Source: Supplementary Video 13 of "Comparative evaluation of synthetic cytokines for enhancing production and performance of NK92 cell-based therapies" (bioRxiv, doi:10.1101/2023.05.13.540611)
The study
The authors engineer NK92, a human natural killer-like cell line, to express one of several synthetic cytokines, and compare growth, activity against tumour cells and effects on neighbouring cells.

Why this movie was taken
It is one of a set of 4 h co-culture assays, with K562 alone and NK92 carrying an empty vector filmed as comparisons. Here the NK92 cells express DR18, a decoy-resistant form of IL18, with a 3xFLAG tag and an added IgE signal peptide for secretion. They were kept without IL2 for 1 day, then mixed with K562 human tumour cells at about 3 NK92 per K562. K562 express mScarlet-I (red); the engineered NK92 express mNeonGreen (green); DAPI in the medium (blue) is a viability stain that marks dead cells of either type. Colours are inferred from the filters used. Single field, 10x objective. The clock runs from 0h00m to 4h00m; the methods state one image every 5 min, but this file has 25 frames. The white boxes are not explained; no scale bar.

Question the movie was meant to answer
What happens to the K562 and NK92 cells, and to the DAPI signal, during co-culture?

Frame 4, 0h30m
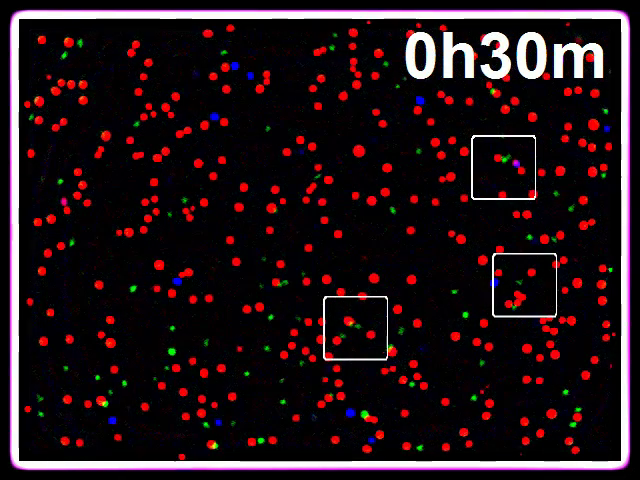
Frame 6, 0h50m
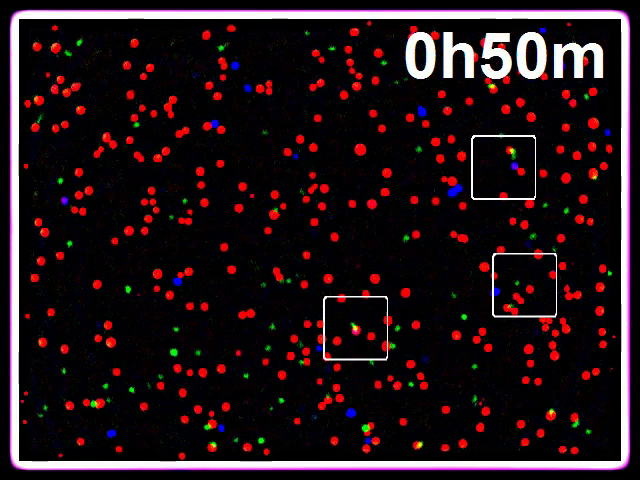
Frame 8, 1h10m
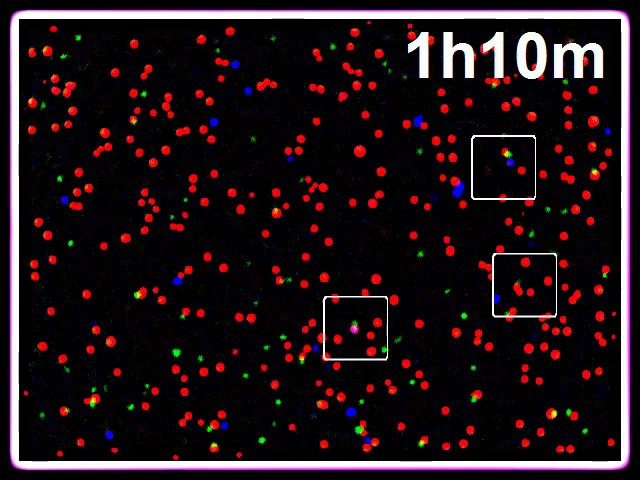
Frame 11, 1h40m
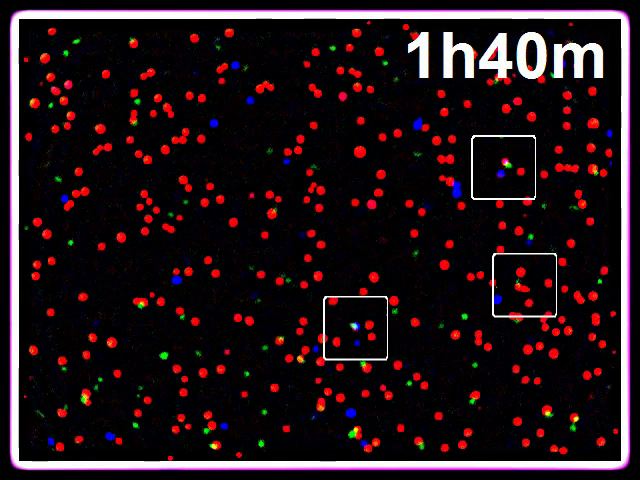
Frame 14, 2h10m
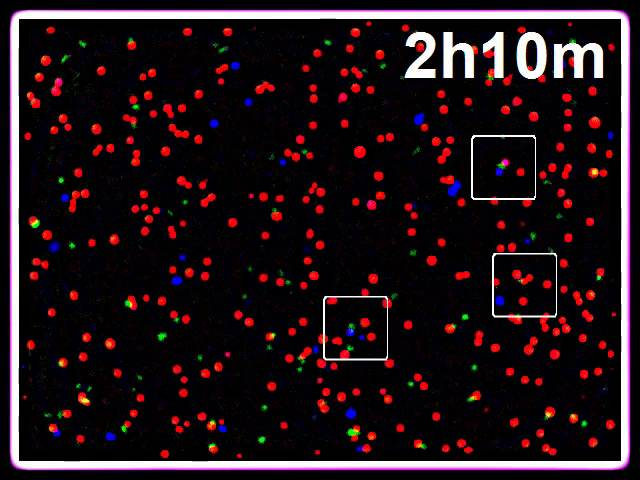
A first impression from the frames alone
Mode of K562 death may shift: early casualties empty of mScarlet-I, later ones stay filled. Seen: the three K562 that take up DAPI by 0h20m-0h50m lose nearly all mScarlet-I within roughly 30-60 min. The K562 that turn DAPI-positive from about 1h20m-1h30m onward still show clear mScarlet-I at 4h00m, including the second upper-box cell about 2.5 h after uptake, next to the same NK92 as the emptied first casualty. The notes treat this as variation between cells; ordered by time it looks like a change in mode. Inference: effectors may deliver weaker hits after a first discharge (smaller or resealed pores), or switch from lytic to slower apoptotic killing. Early victims may also have been fragile cells. Few cells are involved, and the middle-box pair has short follow-up.

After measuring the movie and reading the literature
No shown shift in tumour-cell death mode
In this film the three earliest tumour cells to stain as dead lose their red colour while later ones keep it, but with only six scorable cells, a clipped red display and late-emptying cells in sister films, there is no good evidence that killing changes mode with time.

The decisive tests, unclipped mScarlet traces aligned to DAPI onset and killer-by-killer histories, could not be run on or were not extracted from these display-clipped films. What follows uses displayed values.

The reader saw that the first K562 to take up DAPI lose mScarlet-I, while later ones stay red, and proposed that killing changes mode. The early part is right: 3 of 3 early cells empty, two within about 30-40 min of uptake and the lowest-box cell after holding its red for about half an hour. The named later cells are still red at 4h00m.

The groups are not like for like. The early cells reach near-saturated DAPI within 10-20 min. The upper-left and centre cells gain DAPI over one to two hours and stay below saturation; the middle-box pair was followed for under an hour. DAPI also drifts upward across K562, modestly here and strongly in Videos 8 and 12, including where no NK92 are visible, so a pink K562 is not necessarily a killed one. About half the sampled K562 pixels are clipped in red. The second upper-box cell remains a strong exception: bright DAPI, red only partly reduced, beside the NK92 that had touched the first casualty.

Under one rule this film gives early 3/3 and late 0/3 emptied, p=0.10. None of four sister co-cultures gives a significant split: Video 8 0/0 vs 0/49, Video 9 1/1 vs 1/5, Video 10 2/12 vs 19/50, Video 12 1/2 vs 7/76. Videos 9 and 12 lean towards the claim and Video 8's late cells all keep red; Video 10 leans against it, but by red at last sight is even, 7/12 vs 25/50. By eye, two late Video 12 K562 beside NK92 empty, one within 20-30 min of turning magenta at 2h30m, so late deaths are not always filled.

I tested whether fast DAPI uptake, rather than clock time, predicts emptying. It does in Video 12 (5/22 vs 3/56) but not in Video 10 (17/49 vs 4/13) or elsewhere, so I do not claim it.

The best reading, about 70%, is variation between cells plus DAPI drift and clipping, seen through six cells. A small real time effect is not excluded; its mechanism is untested. The preprint uses the films only to illustrate cytotoxicity (Figs 5 and 3). A perforin-to-death-receptor switch in serial-killing NK cells is already in print, and nothing here tests it.

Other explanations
1. Slow DAPI entry into living or stressed K562 explains the faint late cells: about 60% for the upper-left and centre cells; unlikely for the second upper-box cell and the middle pair, which rise well above neighbours beside an NK92. For: population drift. Against: these cells are in the tail, not at the median.
2. Red clipping hides partial loss: present; inflates 'filled' status, cannot produce the early emptying.
3. Short follow-up: applies to the middle pair (the lowest-box cell needed about 30-40 min to fall), not to the second upper-box cell.
4. Fragile cells die first: about 10%; untestable here.
5. Effector switch from lytic to slower killing, the reader's inference: about 5-10%. For: 3/3 vs 0/3 here, weak lean in Videos 9 and 12. Against: late emptying in Videos 12 and 10, p=0.10 or more in every film. Not tested: caspase, granzyme, pore size, killer-by-killer history.

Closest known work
Nearest opened: PMC12064871 (passages) states that serial-killing NK cells use granzyme/perforin for first kills and switch to death-receptor apoptosis for the final kill, citing Prager et al. 2019 (PMC6719417, not opened). Same: an ordered change of killing mode. Differs: per effector there; here field time, no protease readout. What would be left as new is only mScarlet retention as a sign of it in NK92, and that is not shown.
PMC4820656 (opened at search words): single-cell NK killing of K562 with dye loss to call death; the passages returned do not test leak against time.
PMC6092488 (opened at search words): granzyme and caspase reporters; passages returned not on protein loss.
PMC8976335 (abstract only): NK-92 serial killing by chromium release. PMC8720079 (abstract only): size-dependent dye influx and efflux in secondary necrosis.

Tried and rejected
Tests the claim needs: unclipped red traces aligned to DAPI onset (cannot be run, displayed video only); killer-by-killer order (not run); caspase, dextran or perforin-deficient tests (not in the data). Run instead on displayed values: early/late split in 5 co-culture films, none significant; split by uptake speed, mixed.
First tracker mixed neighbouring cells, box lines contaminated the second and were masked. DAPI-200 rule was loosened to 180. Tracks 36 and 47 of a check rejected; 36 is a blue object without red beside living K562. The crowded Video 12 cluster in a check was not used. Track swaps remain in crowded films, so counts there are approximate. A statement in my first draft about 16 of 40 Video 10 events was not a computed result and is withdrawn, as is the idea that uptake rate governs protein loss.

